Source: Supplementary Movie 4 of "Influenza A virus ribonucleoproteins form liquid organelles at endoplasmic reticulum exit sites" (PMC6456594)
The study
Influenza A has eight RNA segments, each packaged with the viral polymerase (PB1, PB2, PA) and nucleoprotein as a viral ribonucleoprotein (vRNP). After leaving the nucleus, where they replicate, vRNPs gather in cytoplasmic puncta that the authors call viral inclusions. The authors study the nature of these inclusions using live imaging of tagged vRNPs, drugs and electron microscopy.

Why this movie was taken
It is the vehicle (DMSO) control for companion movies in which cells received nocodazole (depolymerises microtubules) or latrunculin A (depolymerises actin). Human lung A549 cells were infected with PR8 virus carrying PA fused to GFP (MOI 10 in the movie description). DMSO was added at 4 h post-infection; one representative cell was filmed at 16 h. Single panel, greyscale: bright signal is PA-GFP, a label for vRNPs. One frame every 2.0 s for 5 min; the printed clock is min:s. Scale bar 10 µm. A white box drawn by the authors may appear at some times.

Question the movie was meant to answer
Without a cytoskeleton drug, how do the PA-GFP-labelled inclusions behave over five minutes?

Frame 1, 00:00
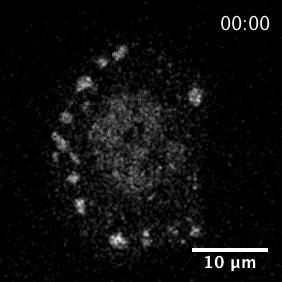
By 16 h after infection, this A549 cell has already exported many vRNPs and gathered them into inclusions, so the movie starts late in the cycle. New vRNPs are assembled in the nucleus, where the polymerase copies the eight RNA segments. In other work they leave through the CRM1 export pathway and bind Rab11a on recycling-type vesicles, which microtubules and their motors can carry toward the plasma membrane. Concentrating vRNPs in inclusions probably helps the eight different segments meet before budding.

PA-GFP forms a dim, grainy haze over a central region about 12 µm across, most likely the nucleus with PA still inside, though free PA and vRNPs cannot be told apart here. About a dozen brighter inclusions, roughly 1 to 2.5 µm wide, lie in the peripheral cytoplasm, mostly along one flank and the lower edge of the cell. Some are compact and rounded; others are elongated or lobed, which could mean neighbours touching, material being pulled, or clusters too close to resolve.

With microtubules and actin untreated, the control asks how far inclusions travel, and whether they fuse, split or change shape. One frame cannot say whether they are fluid or solid; rounding after contact would favour fluid.

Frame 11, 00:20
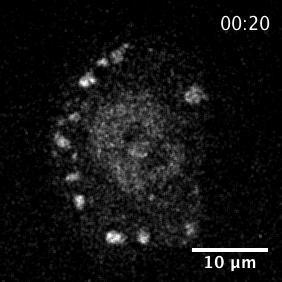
The inclusions mostly jostle in place while changing shape, and one pair along the lower edge appears to fuse. Two small bodies stacked about 1 µm apart at 00:00 drifted slightly farther apart, then became a bent, joined mass by about 00:12 to 00:14 and a single rounded inclusion roughly 1.5 to 1.9 µm wide at 00:20. Relaxing to a compact shape within about 10 s of joining is what surface tension would do to a liquid-like body, and weakens the idea of rigid aggregates; in other work, influenza inclusions rounded about 6 s after fusing (PMC10154025). Tightly clustered vesicles carrying vRNPs could look the same, and overlap in depth remains possible.

The topmost inclusion on the upper left flank does the reverse. It was already separate from the inclusion next to it, but from about 00:02 it drew out a thin tail on its far side, and by 00:16 the tip had gathered into a small bead almost pinched off. Motor pulling on Rab11a membranes could do this, though drift through focus could too. Most larger inclusions shifted only about 0.5 µm, so local remodelling outweighs long-range transport so far.

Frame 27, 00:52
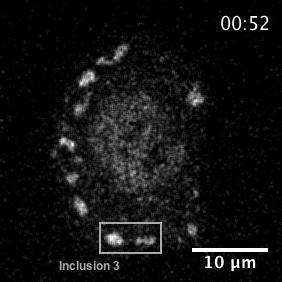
The inclusions stay deformable, stretching and joining within tens of seconds while remaining near their places at the cell edge. At the top of the left flank, in the inclusion boxed as Inclusion 2, the small bead looked cut off at 00:26, was joined again by a thin stalk at 00:28 to 00:30, and was back inside its parent by 00:32. A near-complete split reversed in about six seconds suits a liquid-like body whose thread can refill, though a dim link may never have broken. By about 00:38 a thin bridge joined this inclusion to its next neighbour; the two had been separate since the start, so this is a new contact, still narrow at 00:52.

Along the lower edge, the inclusion that had rounded up after the apparent fusion was drawn into a tapered tail pointing at its larger neighbour by 00:30. It shortened, then lengthened again, and is now a beaded strand about 2.5 µm long, with a gap still separating the two. The larger neighbour stayed compact, so the pull is local, probably from motors on Rab11a membranes, although out-of-plane rotation could add to it.

Farther down the left flank, a smaller inclusion moved about 1 µm toward the next one up. Tethered vesicle clusters remain possible for all of this.

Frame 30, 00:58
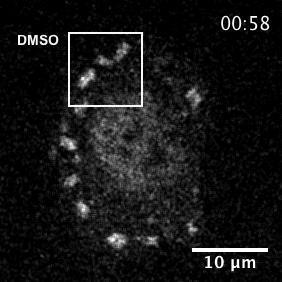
The inclusions keep remodelling on a scale of seconds, with some drawing in while others are pulled thin. On the left flank, a bent, two-lobed inclusion filled in to a single compact oval by 00:58, and the elongated one nearer the lower edge shortened. Both fit surface tension rounding a liquid-like body, although rotation could also shorten them.

Along the lower edge, the beaded strand has not joined its larger neighbour. It stretched into a tapered tail toward it at 00:56; by 00:58 its dense body is in the same place, but the tail has thinned until only faint material remains in the gap. That looks like a thinning strand close to breaking, probably under a local pull on Rab11a membranes, though part may have left focus.

In the boxed group on the upper left flank, the bridge dimmed, leaving the two pieces barely connected. Their neighbour below remains separate, so nothing has fused there yet.

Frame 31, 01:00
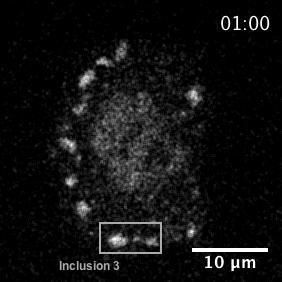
In these two seconds the inclusions hold their places and change mainly in outline, with no fusion. In the lower-edge pair, now boxed as Inclusion 3, the faint material in the gap has gathered into a small bead about 2 µm from the body it seemed to be drawn from. It touches neither side. A liquid-like thread can pinch into beads this way, but a cluster of Rab11a vesicles carrying vRNPs between inclusions would look the same. The bead is dim enough that the split needs to persist before it counts as a real fission.

On the upper left flank, the bridge between the two pieces is no longer clear and the nearer piece has curved into an arc, still separate from the neighbour below. The inclusion on the opposite flank and a small one lower on the left flank look more compact. Slight rounding under surface tension could do this, but changes this small could also come from focus or noise.

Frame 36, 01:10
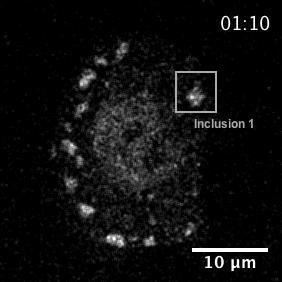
The inclusions keep changing shape in place, and the small bead between the two lower-edge bodies (Inclusion 3) has lasted about ten seconds. It fluctuates in brightness and shifts slightly, but neither body visibly reabsorbs it. This strengthens the case for a split, though a thread too faint to see could remain. The smaller body, still elongated at 01:02, drew into a compact shape by 01:04 and stayed compact, as surface tension would favour once a pull ends. It remains about 4 µm from its larger neighbour, centre to centre.

The next inclusion up the left flank went from an upright oval to a sideways one between 01:04 and 01:06, then became wedge-shaped. Local motor pulling on Rab11a membranes could do this, but so could rotation. Inclusion 1 stretched upright, then became broader and dimmer; it may be loosening or leaving focus.

On the upper left flank, the bridge reappeared around 01:06 and is indistinct again, so that pair is probably still tethered.

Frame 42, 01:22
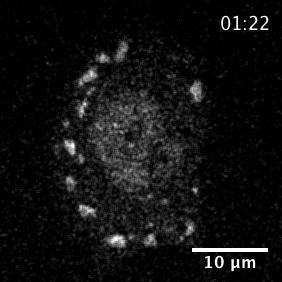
Inclusion 1 pulls itself back together in this interval, so its earlier broadening was not the start of dissolution. From 01:10 to 01:14 it carried a faint extension on its upper side. PA-GFP then gathered into a denser body, which was a smooth oval by 01:18. By 01:22 it is lengthening again on that side, and its centre has moved about 0.8 µm in the same direction. Cohesion rounding a liquid-like body between intermittent pulls on Rab11a membranes fits this cycle, although refocusing or rotation could contribute.

Along the lower edge, the bead is still visible after about 22 s and now sits close to the larger body without clearly merging, so it may be recaptured rather than lost for good. The next inclusion up the left flank has stretched from a wedge into a two-lobed shape, while on the upper left flank the larger inclusion has lengthened obliquely. A faint speck lies between it and the neighbour below, but they have not joined. None of the larger inclusions travels far.

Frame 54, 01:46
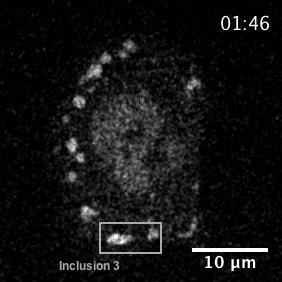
The system completes an apparent handoff between inclusions. The bead earlier drawn from the smaller lower-edge body has now been taken up by the larger one. It was still distinguishable beside that body at 01:34, touched it around 01:38, formed a short tail by 01:42, and is now part of one elongated mass about 3.4 µm long. Having split from one inclusion and joined another, it could be carrying vRNPs between them, which could help different segments mix. The mass has yet to round up, so vesicle clustering or overlap in depth remains possible.

On the upper left flank, the lower neighbour changed from a ragged, beaded strand to a near-circular body about 1.6 µm wide, as surface tension would favour. Conversely, the topmost inclusion narrowed and has been two pieces since about 01:34, probably pulled apart by motors on Rab11a membranes. Near the opposite lower corner, another inclusion was drawn into a thin arc. The inclusion on the flank above it became dimmer and more diffuse, perhaps by leaving focus.

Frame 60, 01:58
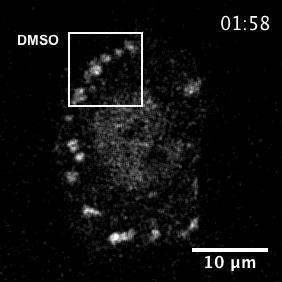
On the upper left flank one inclusion has started to move toward its neighbour, and roundness does not last. The lower neighbour, nearly circular at 01:46, became triangular by 01:52 and is now dimmer and lobed, while shifting roughly 0.5 µm along the flank toward the larger inclusion above. Surface tension alone would keep it round and still, so motors on Rab11a membranes are probably tugging it, although rotation or focus could contribute to the shape. The larger inclusion looked two-lobed at 01:52, drew out a tail toward this body by 01:56, and now has a compact core with fainter material around it. The two have not joined.

The piece separated from the topmost inclusion is still distinct and has shifted about 0.6 µm toward the next inclusion down, supporting a real split and perhaps another transfer.

Along the lower edge, the mass that took up the bead has still not rounded: a dense body carries a dimmer, beaded tail. Either a pull is holding it extended or the parts are docked rather than fully merged, so the earlier handoff remains provisional.

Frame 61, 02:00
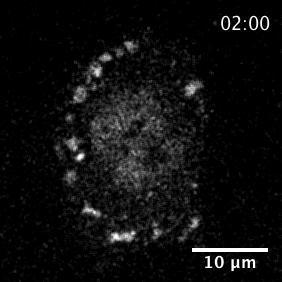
The lower neighbour on the upper left flank keeps closing on the larger inclusion above, while most inclusions hold their places in these two seconds and nothing fuses or splits. Its centre is now about 3.8 µm from that inclusion's, compared with about 4.7 µm near 01:46. It looks like an oval about 1.6 by 2.2 µm, tidier than at 01:58, but the drawn box ran along its edge then, so I cannot count this as recoil. Its middle looks slightly dimmer than its rim, but one noisy frame cannot establish a hollow interior.

The larger inclusion keeps a faint strand pointing toward this oval, still with a gap. A steady approach along one line suggests transport of the whole body, probably by motors on its Rab11a membranes, more than random jostling. The piece from the topmost inclusion is dimmer but separate, so that split holds.

Along the lower edge, the mass that took up the bead keeps its length of about 3.4 µm and has still not rounded up; the small change in how PA-GFP is shared between its ends is no larger than flicker.

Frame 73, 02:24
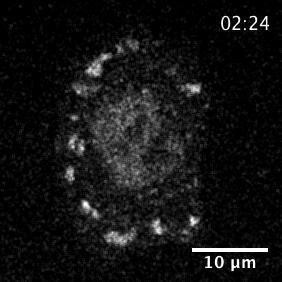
Neighbours keep drawing together in this interval, but the contacts stay loose and nothing rounds up. On the mid-left flank, a small dense body about 2 µm from a dimmer neighbour drew up against it by 02:08 to 02:12. The pair formed an arch at 02:16 and is now one lobed mass about 2 µm across, with a dim centre. Material flowing together from two sides could leave such a gap, as could vesicle clusters docked around a space; noise may exaggerate it.

On the upper left flank, the lower neighbour finished a run of more than 1 µm toward the larger inclusion by about 02:08 and then slowed, with their centres now about 3.2 µm apart. A faint speck on its inner side met it around 02:12 to 02:16, and the two now read as a dim, sideways streak. The larger inclusion and the next one up look like one tapered body in this frame, but the waist between them stays dim and flickers from about 02:12, so this is contact or a thin bridge, not yet fusion. The piece shed by the topmost inclusion has not joined them.

The lower-edge mass that took up the bead filled out by 02:08, then curved and is now about 4 µm long. Its continuity favours merging over simple docking, but it has not relaxed.

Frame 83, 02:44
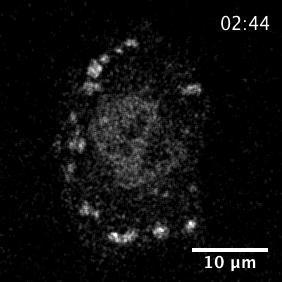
The inclusions stay in loose contact here without fusing, and several recoil. On the upper left flank, the waist between the larger inclusion and the next one up remained dim and variable, and by 02:44 a narrow gap sets off a rounded inclusion about 2.3 µm across from a row of smaller beads; their contact has been brief and reversible. The lower neighbour's streak resolved into two pieces at 02:26 to 02:32, which closed up again by about 02:38, so it was not dispersing. It has now come within about 2.5 µm, centre to centre, of the rounded inclusion, without clearly merging.

Along the lower edge, the two-lobed inclusion beside the long mass rounded up by about 02:38 and stayed compact. The one at the far corner grew a tail around 02:34 to 02:40, then shortened. Both fit liquid-like cohesion acting between pulls, probably on Rab11a membranes, though rotation could contribute.

The long mass still spans nearly 4 µm with two dense ends, so whether it has fully merged is unresolved. The mid-left mass lost its dim centre but shows two lobes, making a stable hollow unlikely.

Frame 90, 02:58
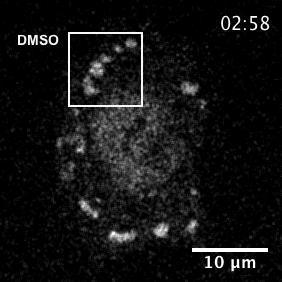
The lower inclusion on the upper left flank reaches toward its rounded neighbour, while that neighbour stays compact, so force acts on individual inclusions rather than on the whole cell edge. The lower body was a sideways lobed patch until about 02:48. It bent by 02:52, and by 02:58 its outer side had become an arm almost touching the rounded inclusion, in the group now boxed. A bridge may be forming, probably by motor pulling on Rab11a membranes, but fusion is not established. The small beads above stay separate and in line, perhaps tethered along a shared track.

On the mid-left flank, the two lobes separated around 02:48 to 02:52 and the inner one condensed, so the joining I reported at 02:24 was also incomplete or reversible.

Along the lower edge, the long mass is more continuous but still about 3.5 µm long, and the next inclusion up the left flank has drawn into a 3 µm rod. Liquid-like bodies under tension fit, as do strings of vRNP-carrying vesicles.

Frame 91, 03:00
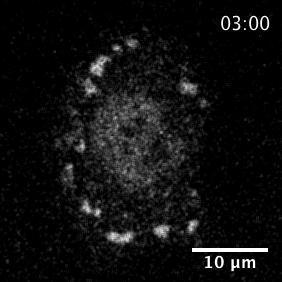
The rounded inclusion on the upper left flank joins the nearest bead above it, while the possible bridge to the neighbour below does not form. At 02:58 a narrow dim gap still set that bead apart; by 03:00 PA-GFP runs continuously through one tapered body about 3 µm long. A liquid-like inclusion could coalesce this quickly on contact, but a similar link here came apart before 02:44, so it needs to persist and round up before it counts as fusion. Docked vesicle clusters would look the same. The lower neighbour has narrowed into a wedge with a clear gap, and the two beads farther along remain separate.

The rod on the lower left flank has bent and thinned near one end, leaving a larger lobe and a small bead barely connected. Local pulling on Rab11a membranes could begin a split this way, although rotation or focus could also contribute. The long lower-edge mass remains about 3.5 µm long and has still not rounded.

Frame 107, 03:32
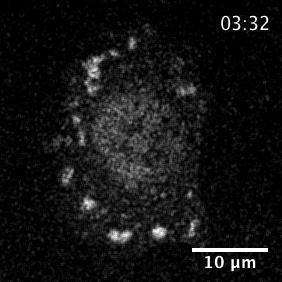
The inclusions on the upper left flank link up into a chain, while other inclusions show both recoil and stretching. The tapered body formed at 03:00 has kept its bead for about 30 s, so that joining now looks firmer, though it has not rounded. The lower neighbour, which has moved at least 3.5 µm along the flank since 00:40 to get here, touched this body by about 03:20; the neck then dimmed and recovered, and at 03:32 PA-GFP runs through a lobed string roughly 5 µm long. Approach over several micrometres followed by joining is a long-distance encounter, so inclusions here are not confined to their starting places. The uneven lobes suggest docking or bridging under tension more than full fusion, and earlier links here came apart.

On the lower left flank, the possible split reversed: the small bead was drawn back by 03:16 and the rod shortened into a compact body about 2 µm wide by 03:32, as a cohesive, liquid-like inclusion would. Meanwhile, the far-corner inclusion thinned into a strand and the one on the opposite flank became a dim, sideways streak, probably through local pulling on Rab11a membranes, although focus loss could contribute. The long lower-edge mass remains two-lobed and unrounded.

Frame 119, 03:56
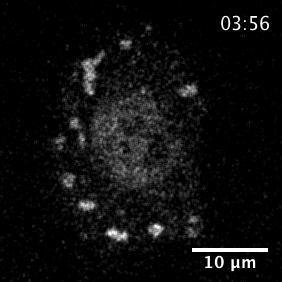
The chain on the upper left flank consolidates instead of coming apart, making this the most durable joining among these neighbours so far. The lower neighbour has stayed attached, through a narrow neck around 03:44, and by 03:56 PA-GFP runs almost evenly along a body about 4.5 µm long. The small bead beyond its upper end is no longer separate; an oblique arm about 2 µm long now occupies the space between, so the bead was probably drawn in. Smoothing of the lobes fits material flowing between joined liquid-like inclusions, but the rod has not rounded, so tension on Rab11a membranes, or alignment of docked vesicles along a track, may be holding it.

On the lower left flank, an inclusion put out short arms at 03:36, retracted them by 03:44 and became a sideways oval. The opposite-flank inclusion also drew in, so its streak was not dispersal. The far-corner strand has been two dim pieces since about 03:44, a possible split, though focus loss could hide a link. The long lower-edge mass shortened to about 3 µm but remains lobed.

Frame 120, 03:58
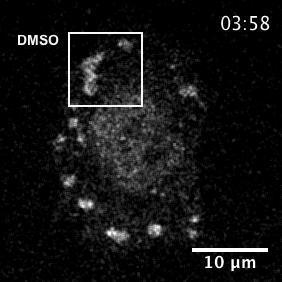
The chain on the upper left flank, now boxed, holds together through these two seconds. PA-GFP continues from the oblique arm to the lower end, and the topmost inclusion remains separate. Its shaft looks more kinked and lobed than at 03:56, but its outline has wavered this much in many frames since about 03:48, so I cannot treat the kink as a distinct bending event. The slightly broad, hollow-looking lower end could be noise in the same way, as similar dim centres earlier did not last. What the frame does support is that the links made since 03:32 persist while the outline keeps fluctuating. A liquid-like body held at several points by Rab11a membranes could behave this way, as could a flexible string of docked vesicle clusters.

At the far corner, the two pieces lie about 2 µm apart with no clear link, which supports a split. The other larger inclusions hold their places.

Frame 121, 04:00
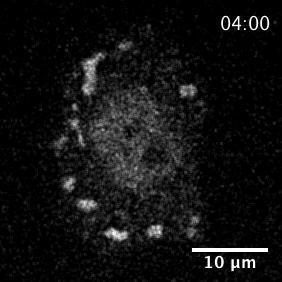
The chain on the upper left flank stays joined, with the oblique arm still attached and PA-GFP spread fairly evenly along a body close to 6 µm long. Its shaft looks straighter than at 03:58, but the difference is within its usual wavering, so it says little about elasticity. The hollow look at its lower end has gone, so it was transient. Liquid-like bodies held at several points by Rab11a membranes and flexible strings of docked vesicles remain equally possible.

Just below, a compact bead on the mid-left flank has become a thin streak about 2 µm long, one end approaching the inclusion above. A similar streak was visible there about ten seconds earlier, so this material stretches repeatedly along the same line, probably by motor pulling along a track. A bead now lies about 2 µm beyond that inclusion, but the box edge crossed that spot at 03:58, so I cannot say it was newly shed.

The far-corner pieces remain two, and the lower-edge mass is still unrounded.

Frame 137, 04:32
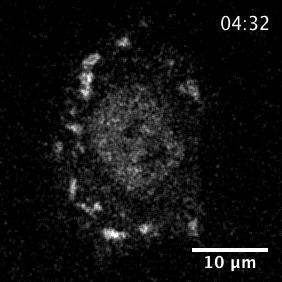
The inclusions are mostly drawn out over these 32 seconds, and one link in the upper-left chain thins without clearly breaking. Its oblique arm was continuous through about 04:26; at 04:32 a dim gap sets off an oval piece about 2.3 µm long from a two-lobed lower body. A similar gap appeared at 04:16 and refilled, so this is probably a neck under tension, not a split.

On the mid-left flank, the streak bridged to the inclusion above at 04:02 to 04:04, then most of it shortened back into a bead by 04:06. Afterwards that inclusion averaged about one third more PA-GFP than before, and a faint link returned around 04:12. Material may have passed across the bridge, although refocusing could brighten it too.

At the far corner, the two pieces became one strand by about 04:10 and remain joined, so that split was reversible or never complete. On the lower left flank, a sideways oval stretched, bent into a V by 04:10 to 04:22, and is now a beaded strand about 3.4 µm long; the inclusion above thinned into an upright rod. On the opposite flank, Inclusion 1 pulled into two lobes around 04:18 to 04:20, then became ragged and dim. Neighbours pulled in different directions suggest local motor forces on Rab11a membranes rather than whole-cell movement, although rotation could contribute.

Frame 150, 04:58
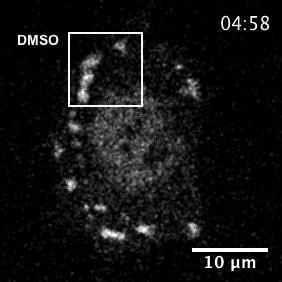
The upper-left chain stays in one piece: the dim neck seen at 04:32 carried PA-GFP again by about 04:40 and, though it fluctuates, still does, leaving a bent, lobed body a little over 6 µm long. Persistent lobes mean its parts have not fully coalesced: a liquid-like body held under tension fits, as does a string of docked vesicle clusters.

On the lower left flank, the upright rod shortened to a compact body about 1.5 µm across, and the far-corner inclusion also rounded up, as cohesion would favour once a pull eases. The beaded strand between them and the lower edge drew in by about 04:46, leaving a small bead about 2 µm from its main body that has stayed apart since, a possible split. On the opposite flank, Inclusion 1 stays ragged, and a small dense bead has settled about 4 µm beyond its upper side; whether it was shed from Inclusion 1 or arrived from elsewhere is not visible.

Near the end of five minutes, the control inclusions still stretch, recoil, join and separate, most within about 3 µm of where they began, probably through local motor forces on Rab11a membranes. The lower-edge mass never rounded, so contact alone does not guarantee full fusion.

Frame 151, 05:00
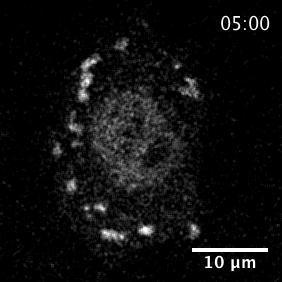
The inclusions end the five minutes still remodelling. On the mid-left flank, an inclusion and the small bead just above it, separate at 04:58, now seem linked by a faint strand about 2 µm long, and the inclusion has dimmed as if PA-GFP were spreading into it. A pull on Rab11a membranes along a track could do this within two seconds, but with no later frame I cannot tell a lasting bridge from flicker.

The upper-left chain keeps its length but shows three lobes with narrow necks, so its parts are attached without having blended. Along the lower edge, the neighbour of the long mass drew into a compact oval, as cohesion would favour, while the long mass stays lobed and the small bead nearby remains apart.

Overall, this control shows deformable inclusions that exchange contacts. Most end within about 3 µm of their start, but the inclusion at the lower end of the chain had travelled roughly 5 µm along the flank before it joined, so longer encounters also occur. That fits liquid-like bodies under intermittent local force, although clusters of vRNP-carrying vesicles are not excluded; whether microtubules or actin supply the force needs the drug movies.

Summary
Influenza A polymerase copies the eight RNA segments in the nucleus. From other work, vRNPs then exit and gather on Rab11a membranes; clustering probably helps different segments meet. At 16 h this A549 cell already has about a dozen PA-GFP inclusions in its peripheral cytoplasm, around a steady central haze that is probably nuclear PA (00:00).

Over five minutes the inclusions reshape continually. A lower-edge pair joined near 00:12 and had rounded by 00:20. In Inclusion 2, a bead nearly split off and was taken back (00:26 to 00:32). A bead left the lower-edge body near 01:00 and joined its larger neighbour by about 01:42, though the resulting mass never rounded. On the upper left flank, one inclusion travelled about 5 µm toward its neighbours, fastest from 01:46 to 02:08, and touched them by 03:20. Together they formed a chain that thinned at times (04:16, 04:32) but held, still lobed, to 05:00. Cohesion working against intermittent pulling, probably by motors on Rab11a membranes, would explain this cycle.

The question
With vehicle alone, inclusions stay dynamic: they deform within seconds, touch, join, thin and separate. Their pattern loses all resemblance to itself within about two minutes, and a typical inclusion shifts about 0.5 µm in 30 s. Most end within about 3 µm of where they began, with the 5 µm traveller the exception. The movie answers clearly for movement and shape change: compare Inclusion 1 at 00:00, 01:10, 02:24 and 05:00. It answers only partly for fusion and fission. The rounding by 00:20 is the best fusion candidate, and its pace matches the roughly 6 s relaxation measured elsewhere (PMC10154025); the long-distance joining of 03:20 to 03:56 is the most durable. Several other contacts reversed. Overlap in depth and focus loss cannot be excluded, and mobile vesicle clusters could look similar.

The companion movies help with the source of force. In the nocodazole cell, inclusions shift only about 0.2 µm in 30 s and half the pattern survives two minutes; the latrunculin A cell moves and remodels about as fast as this control. That points to microtubules, in line with other work on nocodazole (PMC10695400), but it is one cell per condition.

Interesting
1. Contact often fails to produce rounding: the lower-edge mass and the upper-left chain stay lobed for minutes. Tension, high viscosity or docked vesicles could prevent full coalescence. Moderately sure of the observation, unsure of the cause. Test by imaging Rab11a and PA-GFP together in fast three-dimensional stacks, bleaching one lobe and watching recovery, then correlative electron microscopy.

2. A bead apparently passes between inclusions (01:00 to 01:42), and a bridge on the mid-left flank (04:02) is followed by a brighter recipient. Such transfer could mix vRNPs carrying different segments. Moderately sure of the bead's path, less sure of the second case; the cargo is unknown. Test by photoconverting one inclusion, tracking whether its vRNPs enter neighbours, and labelling segments by RNA FISH.

3. Inclusions line one flank and the lower edge, leaving most of the opposite flank bare, and this pattern persists. They may be anchored to a local structure; other work proposes that the endoplasmic reticulum supports their fusing, dividing and sliding (PMC10695400). They could also reflect uneven cytoplasm in this plane. The pattern is clear here; anchoring is a guess. Test with organelle markers, whole-cell volumes and many cells.

